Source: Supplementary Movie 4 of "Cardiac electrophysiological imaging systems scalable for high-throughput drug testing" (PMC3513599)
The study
The authors build low-cost optical systems for recording membrane voltage and intracellular calcium in isolated guinea pig hearts and ventricular tissue slices, and try them with and without a calcium channel blocker.

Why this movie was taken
It belongs to a test of a consumer high-speed camera (Casio EX-FH100) for calcium imaging. A whole Langendorff-perfused guinea pig heart, mostly left ventricle in view, beats in its own sinus rhythm at about 36 °C; the methods describe blebbistatin to suppress motion. It is loaded with the calcium dye rhod-2 (brighter when calcium rises), lit by a filtered green LED and viewed through an emission filter. There is one panel: the file as saved on the camera, before any MATLAB processing. The colours come from the camera's own colour sensor and do not mark separate dyes. It was recorded at 240 frames per second (1/250 s exposure) and plays at 30, so about eight times slower than life. No scale bar or clock is described for it.

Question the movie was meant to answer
Can an unprocessed consumer-camera recording show changes in calcium-dye fluorescence in the heart, and if so, how do they vary over time and across the surface?

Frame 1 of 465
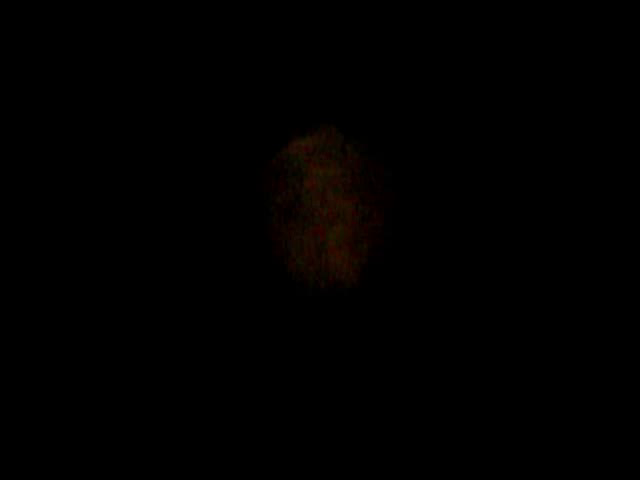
The guinea pig heart here is kept alive by perfusing its coronary arteries, and its own sinus node sets the beat. Normally each impulse spreads through the His-Purkinje network and then from myocyte to myocyte through gap junctions. Depolarisation opens L-type calcium channels, and the entering calcium triggers a larger release through ryanodine receptors in the sarcoplasmic reticulum. SERCA and the sodium-calcium exchanger then clear it more slowly, so each beat should give a fast rise and slower fall in rhod-2 fluorescence. Blebbistatin blocks myosin downstream of calcium, so the transient can continue with little contraction. The recording spans about 1.9 s of real time, probably several beats at the rates usual for perfused guinea pig hearts, and tests whether the raw camera signal follows them.

In this frame the ventricle gives only a faint glow, just enough to make out its tapering outline. That would fit myocytes in diastole, with cytosolic calcium low and rhod-2 mostly unbound, but one frame cannot separate this from weak dye loading, dim illumination or a short exposure. The blocky mottling is probably sensor noise and compression, so I would not read it as regional calcium differences. A later, heart-wide brightening and decay would support the diastolic reading.

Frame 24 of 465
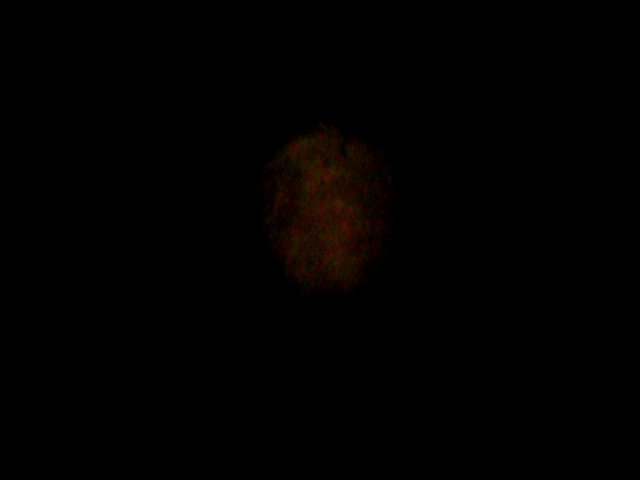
The ventricular myocytes are probably just entering a calcium transient. Rhod-2 fluorescence stays low and level for about 90 ms, then rises by roughly 40% between frames 22 and 24, within about 8 ms. The step is many times the earlier flicker and spans the visible ventricle from base to apex. An abrupt, widespread onset is what Purkinje-led activation and ryanodine-receptor release would produce, and it supports the earlier reading of the dim glow as diastole. A slower decay is still needed to confirm it.

A lobe beside the base, set off by a dark cleft, fires first. It begins to brighten at about frames 12 to 13, roughly doubles by frames 17 to 18, and leads the ventricle by about 45 ms. That order fits an atrial appendage, whose myocytes are activated before the atrioventricular node passes the impulse on, although position and timing alone do not prove what the lobe is. Because lobe and ventricle brighten at different times, a change in exposure cannot explain the rise. I cannot read a direction of spread across the ventricle from this one upstroke.

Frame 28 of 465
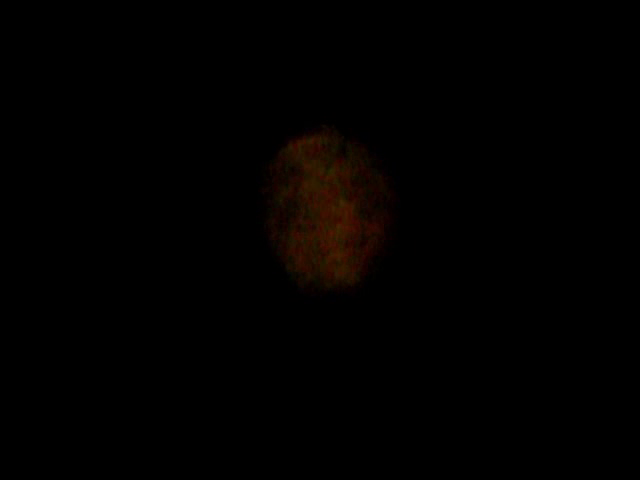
The ventricular myocytes are still on the upstroke of the calcium transient. Over these 17 ms rhod-2 fluorescence climbs from about 40% to about 75% above its diastolic level, base, apex and flanks included, with the largest absolute gain from mid-ventricle toward the apex. A rise lasting some 25 ms is plausible even though each cell's ryanodine receptors open within a few milliseconds of L-type calcium entry. Release must outpace SERCA uptake, rhod-2 takes time to bind calcium, and each patch of surface pools many cells activated at slightly different times.

The lobe beside the base does the opposite: it has already lost about a quarter of its rise while the ventricle brightens. Opposite changes at the same moment rule out an exposure shift, and they fit an atrial appendage whose earlier transient is already decaying.

The stronger gain toward the apex could reflect slightly later activation, better dye loading or more light there. I see no moving front in this one upstroke, so it does not establish a direction of spread.

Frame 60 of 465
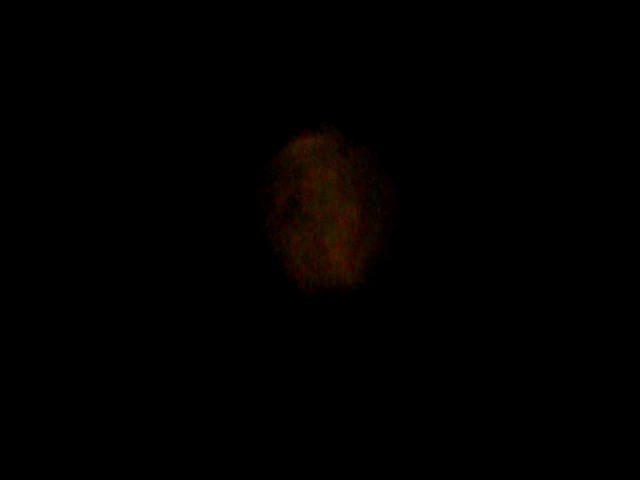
The ventricular myocytes have passed the peak of the calcium transient and are now clearing calcium. Rhod-2 fluorescence tops out at about frame 35, begins to sag from about frame 42, has lost nearly a fifth of its rise by frame 49, and by frame 60 keeps only about half of it. The top is therefore rounded, within a tenth of the peak for about 70 ms, and runs into a fall that steepens. This fall after a widespread rise supports the transient reading, although a repeat on the next beat is still needed to exclude bleaching or drift.

The rounded top is plausible because guinea pig myocytes have a long action potential plateau: L-type channels keep admitting some calcium while SERCA pumps it back into the sarcoplasmic reticulum and the sodium-calcium exchanger extrudes it. Dye buffering probably broadens it further. Removal then outpaces entry and release.

The lobe beside the base has fallen to half its rise by about frame 33, while the ventricle is still at its peak, so its transient is clearly the shorter one, as expected of atrial muscle. The ventricle's flanks look darkest by frame 60, but they are also dimmest in diastole, so this does not show earlier recovery there.

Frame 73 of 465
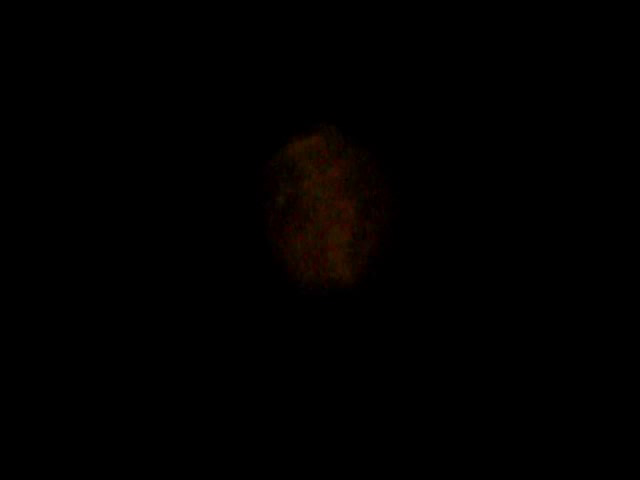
The ventricular myocytes are clearing most of the first transient. Rhod-2 fluorescence falls steadily over these 54 ms, from about half of its rise to about 15%, with mid-ventricle, base rim, apical strip and flanks all taking part. The half-way point comes about 150 ms after the half-way point of the rise, of the same order as the roughly 125 ms reported for rhod-2 in faster-beating guinea pig hearts (PMC9496179). The rise took about 25 ms, so the fall is several times slower. That asymmetry is what calcium handling predicts: ryanodine receptors release calcium in a brief burst, whereas SERCA and the sodium-calcium exchanger must remove it ion by ion, and calcium leaving its buffers, rhod-2 included, prolongs the tail.

The fall is now quicker than when the signal first left its top. This would fit repolarisation ending L-type entry and letting removal dominate, but voltage is not recorded here.

The rim near the base and a strip toward the apex remain the easiest parts to see only because they start brighter; they lose their signal along with the rest. Bleaching could add to the decline; a fresh upstroke from this low level would argue against it as the main cause.

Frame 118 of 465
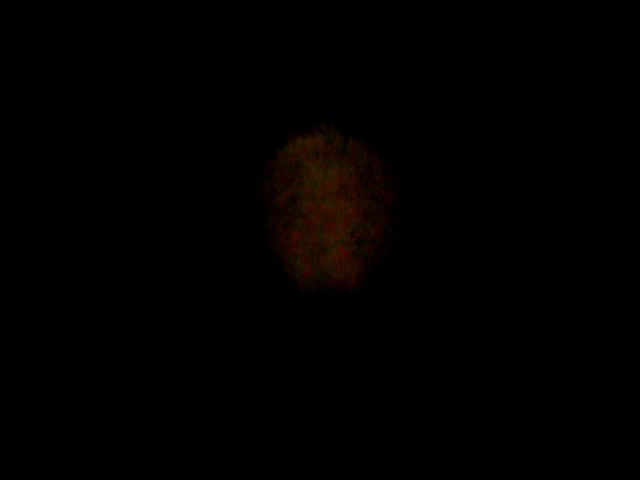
The ventricular myocytes have started a second calcium transient. Rhod-2 fluorescence loses its last tail by about frame 85, then stays flat to frame 115 at the level it held before the first beat, as expected when SERCA and the sodium-calcium exchanger have brought calcium back to diastole. It then covers about 60% of its previous excursion between frames 115 and 118, within about 12 ms, from base to apex and flanks included. This fresh rise from an unchanged baseline argues against bleaching or drift as the cause of the earlier fall. The onsets are about 389 ms apart, or about 154 beats per minute, plausible for a sinus rhythm in an isolated guinea pig heart.

The lobe beyond the cleft at the base fires first again. It begins to brighten at about frame 105, is half-way up by 106 and peaks near 111 while the ventricle is still flat, leading it by about 47 ms. A lead of the same size on two beats strengthens the atrial appendage reading: atrial cells fire first, and the atrioventricular node delays the ventricles. No direction of spread across the ventricle is resolved by eye.

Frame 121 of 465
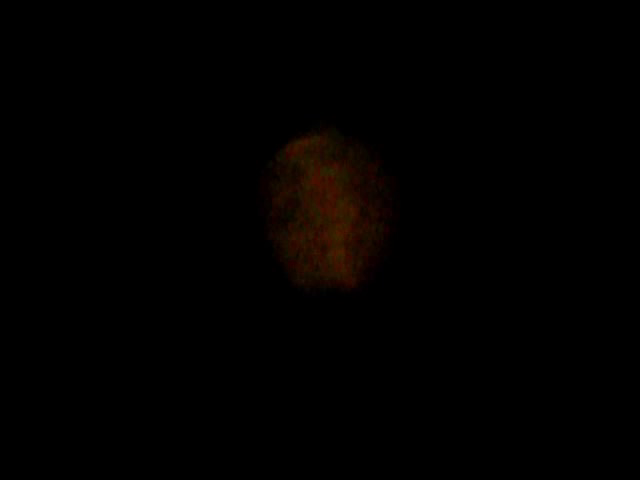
The ventricular myocytes are in the late upstroke of the second calcium transient. Over these 12.5 ms rhod-2 fluorescence goes from about 60% to about 90% of the first beat's excursion, and the flanks rise in proportion with mid-ventricle. The strip toward the apex gains most because it is behind: at frame 118 it has covered a little over 40% of its rise against nearly 60% in mid-ventricle, and it was similarly behind, about a third against half, at frame 24 of the first beat. A repeated lag of this kind is what slightly later activation toward the apex would give. Brighter tissue alone would scale the gain but not delay it, although the strip is also the brightest part in diastole, through loading, light or geometry. The difference is only a few milliseconds, less than a frame, so no front can be seen moving.

The lobe beyond the cleft at the base fades as the ventricle brightens, as it did on the first beat. If it is an atrial appendage, its cells are already clearing calcium, as expected from their earlier activation and shorter transient.

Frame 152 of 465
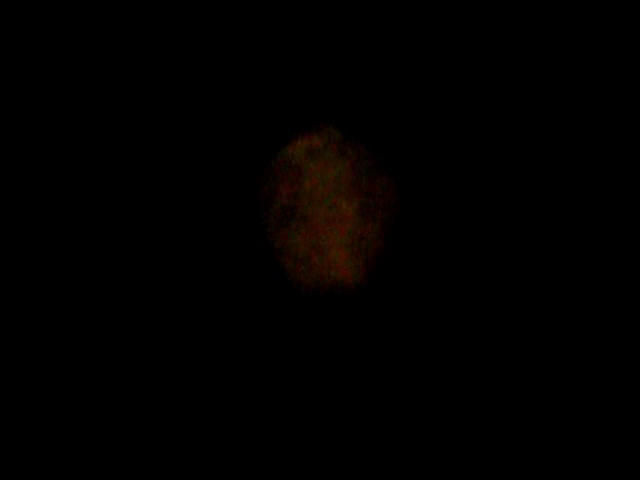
The ventricular myocytes have passed the peak of the second transient and are well into clearing calcium. Rhod-2 fluorescence peaks between about frames 125 and 133, sags from about frame 134, is down by about a sixth of its rise at frame 142 and by over 40% at frame 152. The sag starts about 75 to 80 ms after the upstroke began, the same delay as on the first beat. A repeated rise, rounded top and steepening fall are hard to explain by bleaching or exposure drift, so the raw signal is most likely following beat-to-beat calcium release and removal.

The second peak matches the first to within about 1%, which suggests that sarcoplasmic reticulum release and SERCA and exchanger activity are steady between beats. The flanks again look darkest as the signal falls, while the base rim and apical strip persist, which fits fixed differences in loading, light or tissue geometry. The lobe at the base loses most of its rise over the same period, reaching half by about frame 129, so it again recovers well before the ventricle. Guinea pig atrial muscle is known to have shorter calcium transients and action potentials than ventricular muscle (PMC10650485).

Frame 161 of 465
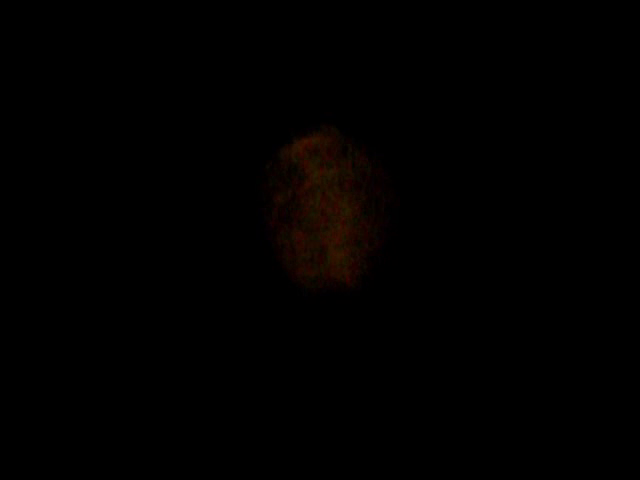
The ventricular myocytes are in the steep part of calcium removal from the second transient. Over these 37 ms rhod-2 fluorescence falls from over half of its rise to about a quarter, across the whole ventricle. It crosses the half-way level about 150 ms after the half-way point of the rise, and by frame 161, roughly 190 ms after this upstroke began, it stands where the first beat stood at the same delay. The fall contrasts with an upstroke of about 25 ms, which fits removal limited by the turnover of SERCA and the sodium-calcium exchanger, with calcium leaving rhod-2 and native buffers prolonging the tail. The close match to the first beat suggests that removal runs at the same pace.

The dimming is shared across the ventricle, with no recovery front. The rim near the base and the apical strip remain the easiest parts to see, as in the first decay, so fixed differences in loading, light or geometry still explain them better than slower local uptake.

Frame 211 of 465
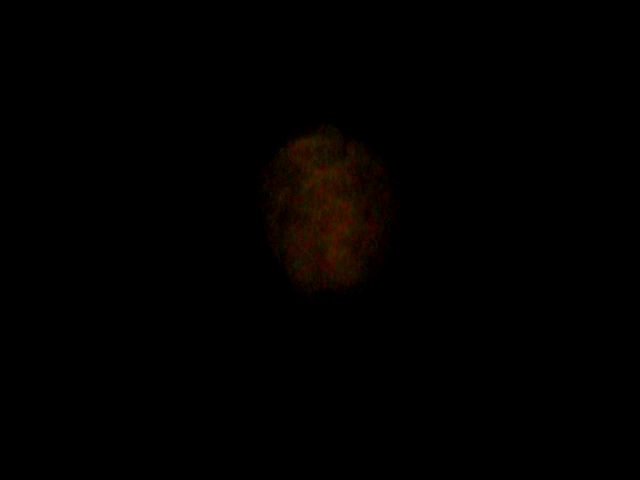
The ventricular myocytes have started a third calcium transient, so the regular beat is holding. Rhod-2 fluorescence loses its last tail by about frame 180, then stays flat to frame 207 (roughly 110 ms). This fits a diastolic interval in which SERCA and the sodium-calcium exchanger have lowered calcium and ryanodine receptors can recover. Between frames 208 and 211, within about 15 ms, the ventricle covers about two thirds of its usual excursion from base to apex, flanks included. This onset comes about 384 ms after the second, close to the earlier 389 ms, as expected from steady sinus pacing.

The lobe beyond the cleft at the base fires first for the third time. It starts at about frame 198, is half-way up by 199 and peaks by about 205, leading the ventricle by about 43 ms. A nearly constant lead before each ventricular rise makes an atrial appendage the likeliest reading, with each atrial impulse conducted through the atrioventricular node. No ventricular wavefront can be seen by eye.

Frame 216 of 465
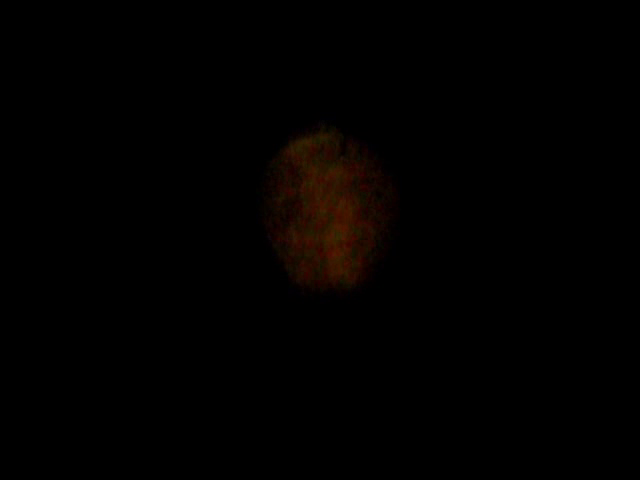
The ventricular myocytes finish the third calcium upstroke and reach its rounded top. Over these 21 ms rhod-2 fluorescence goes from about two thirds to nearly all of its usual excursion, mostly by frame 214, and the flanks rise with the rest. A gain that slows like this fits ryanodine-receptor release tapering off as the sarcoplasmic reticulum empties and the channels close, with SERCA uptake and residual L-type entry coming closer to balance.

The central and apical strip gains most at this stage for the third time, again because it lags: at frame 211 it has covered somewhat less of its rise than mid-ventricle. Three beats with the same order make a slightly later activation toward the apex likely, on top of the strip's fixed extra brightness, though the lag is only a few milliseconds and no front is visible.

The lobe beyond the cleft fades from about 80% to about half of its rise while the ventricle brightens. That is what an atrial appendage past its peak would show.

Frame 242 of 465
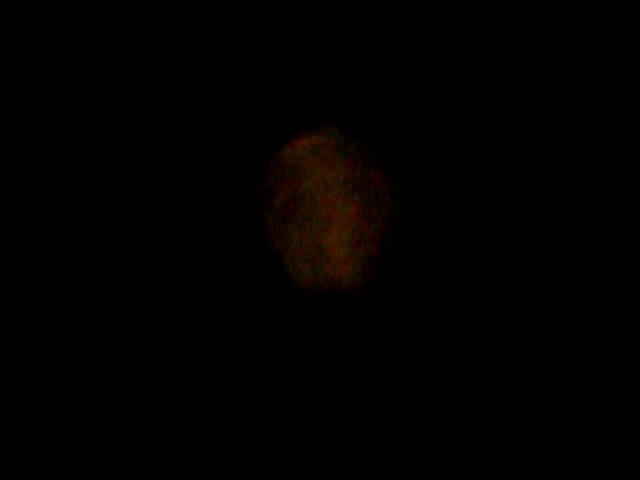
The ventricular myocytes have passed through the rounded top of the third calcium transient and are clearing calcium. Rhod-2 fluorescence holds to about frame 224, sags from about frame 226, and by frame 242 has lost about a third of its rise, the central strip included. The sag starts about 75 ms after this upstroke, as in the first two beats.

A delay that repeats over three beats fits a stable action potential plateau. While it lasts, L-type entry and remaining release can roughly offset SERCA and the sodium-calcium exchanger; as it ends, removal prevails. Voltage is not recorded here, so that link is inferred, and rhod-2's own buffering may also widen the top.

The base rim and the strip toward the apex again persist, which adds nothing new about regional recovery. The lobe beyond the cleft keeps fading and is close to its resting glow by frame 242, so the atrial transient is nearly over while the ventricle is still high.

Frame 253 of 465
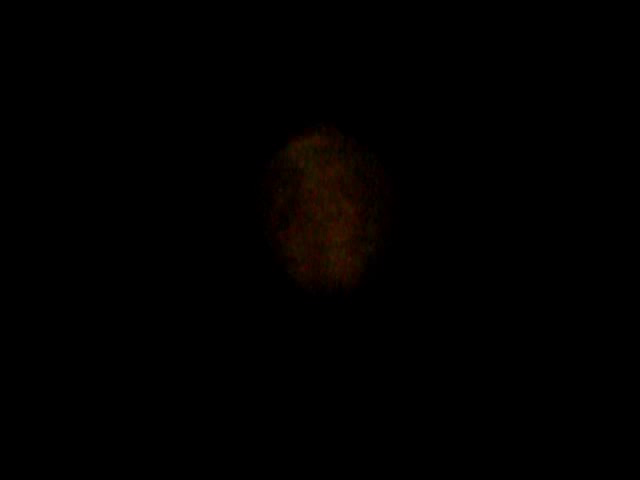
The ventricular myocytes are well into clearing calcium from the third transient. Rhod-2 fluorescence falls from about two thirds to about a quarter of its rise over these 46 ms, with no abrupt step, and about 190 ms after this upstroke it is low across the ventricle. The first two beats had declined to the same quarter at this delay, so SERCA and the sodium-calcium exchanger seem to be removing calcium at a steady pace.

The base rim and the strip from mid-ventricle toward the apex dim by a similar share as mid-ventricle. Their glow during each decay is therefore not just constant background: myocytes there take part in the fall, on top of a brighter baseline set by dye loading, light or geometry. The flanks fall too, and no recovery front crosses the surface.

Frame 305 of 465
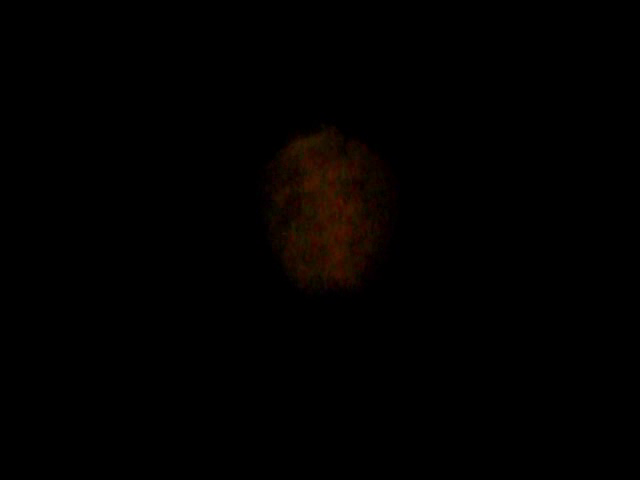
The ventricular myocytes have finished clearing the third transient, rested through diastole and started a fourth. Rhod-2 fluorescence loses its last quarter by about frame 270, then stays flat to frame 301, some 130 ms. Between frames 301 and 305, within about 17 ms, the ventricle covers about 70% of its usual excursion from base to apex. This onset falls about 394 ms after the third, so the sinus rhythm is still steady. The return to the same diastolic level and a similarly bright upstroke suggests that the sarcoplasmic reticulum refills enough between beats for repeated release.

The lobe beyond the cleft brightens ahead of the ventricle for the fourth time, from about frame 291, and is half-way up by about 293, some 45 ms before the ventricle. The lead has stayed near 45 ms on every beat, which is what steady atrioventricular conduction would give, although calcium onsets in two patches of surface are not a direct measure of nodal delay. A brighter patch toward the base looks blocky and does not establish an early activation site.

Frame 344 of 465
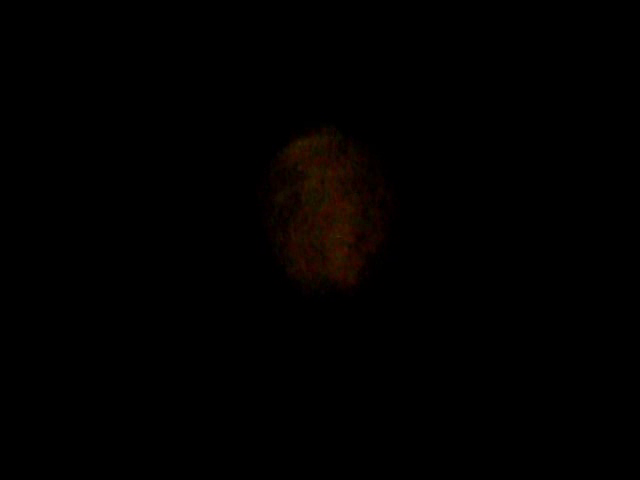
The ventricular myocytes have completed the upstroke of the fourth calcium transient, passed its rounded top and cleared over half of it. Rhod-2 fluorescence reaches its top by about frame 311, sags from about frame 320, is down by nearly a fifth at frame 331 and keeps only about a third of its rise by frame 344. The sag begins about 75 ms after this upstroke, as in the earlier beats, and the peak matches theirs to within about 2%. The balance between calcium entry, release and removal is therefore stable from beat to beat, with no sign of alternating large and small transients.

The flank on the cleft side darkens while the central strip is still bright. That flank is also much dimmer in diastole, and its fall runs close to mid-ventricle's once each is scaled to its own rise, so I would not infer a recovery sequence.

The lobe beyond the cleft has lost half of its rise by about frame 313, when the ventricle is at its peak, so the atrial transient is again about half as long as the ventricular one.

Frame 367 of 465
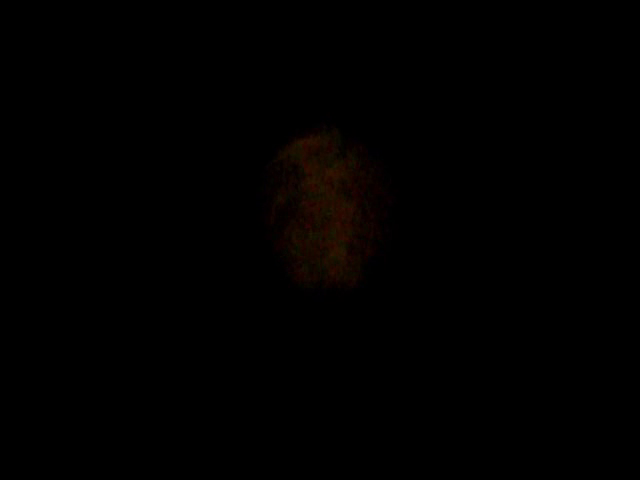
The ventricular myocytes have probably cleared most of the fourth calcium transient and are approaching diastole. Rhod-2 fluorescence sinks gradually over these 96 ms, most readably from mid-ventricle to the apex, with no step that stands out from the flicker. After about frame 359 any further loss is hard to separate from noise. By now, roughly 260 to 290 ms after the upstroke, the third transient had also become low and nearly flat, so SERCA and the sodium-calcium exchanger appear to be keeping a similar pace. A flattening tail is expected because removal slows as cytosolic calcium falls, although the camera's dark floor could flatten it too.

The strip toward the apex dims with the rest but stays relatively bright, again suggesting a shared fall over uneven baseline brightness. The lobe beyond the cleft is faintly visible, without a clear rise. At the earlier interval, the next ventricular upstroke is still about 100 ms away, so I would not call this atrial firing.

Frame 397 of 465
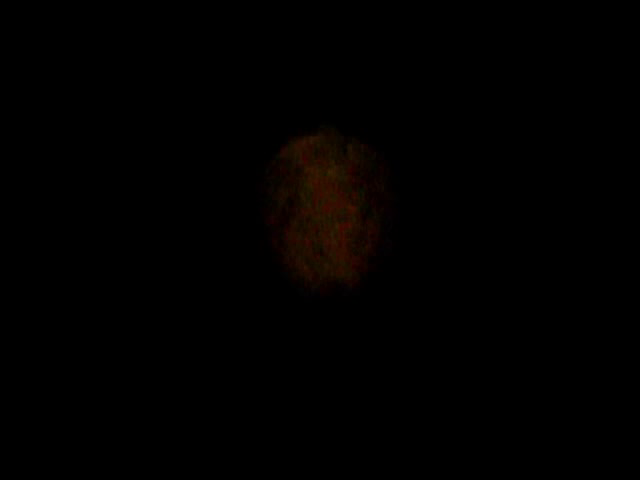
The ventricular myocytes have ended diastole and begun a fifth calcium transient. Rhod-2 fluorescence stays flat through frame 394. By frame 397, within about 12 ms, it covers over 40% of its usual excursion, from base to apex and along the flanks. The onset follows the fourth by about 388 ms. Across five onsets the intervals run from 384 to 394 ms, about 154 beats per minute, so the sinus node seems to be pacing steadily.

The lobe beyond the cleft starts to brighten at about frame 385 and peaks near frame 392, while the ventricle is still dim, a lead of about 46 ms. This is its fifth lead, again consistent with an atrial appendage firing before conduction through the atrioventricular node. It also fits the earlier decision not to call its faint glow at frame 367 atrial firing.

The ventricle brightens almost together, as rapid Purkinje-led activation would predict, but not quite: at frame 397 mid-ventricle is half-way up while the strip toward the apex has covered only about a third of its rise. The same order has appeared on earlier beats.

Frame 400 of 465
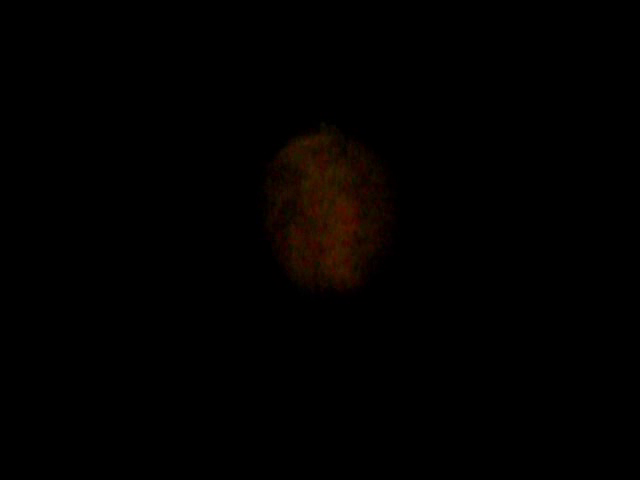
The ventricular myocytes are in the late upstroke of the fifth calcium transient. Over these 12.5 ms rhod-2 fluorescence doubles its gain, from over 40% to about 85% of its usual excursion, base, apex and flanks included. Calcium release through ryanodine receptors therefore still strongly outpaces SERCA uptake in the pooled signal, with rhod-2 binding and small differences in activation time between cells possibly stretching the rise.

The strip toward the apex gains most, catching up from its later start. The flanks rise in proportion to mid-ventricle and the apical edge becomes easier to trace, so dimmer muscle shares the same transient. Individual bright patches shift from frame to frame, so they are noise or compression rather than calcium waves, and no front can be seen. The lobe beyond the cleft is past its peak and does not gain alongside the ventricle, which fits an earlier atrial transient.

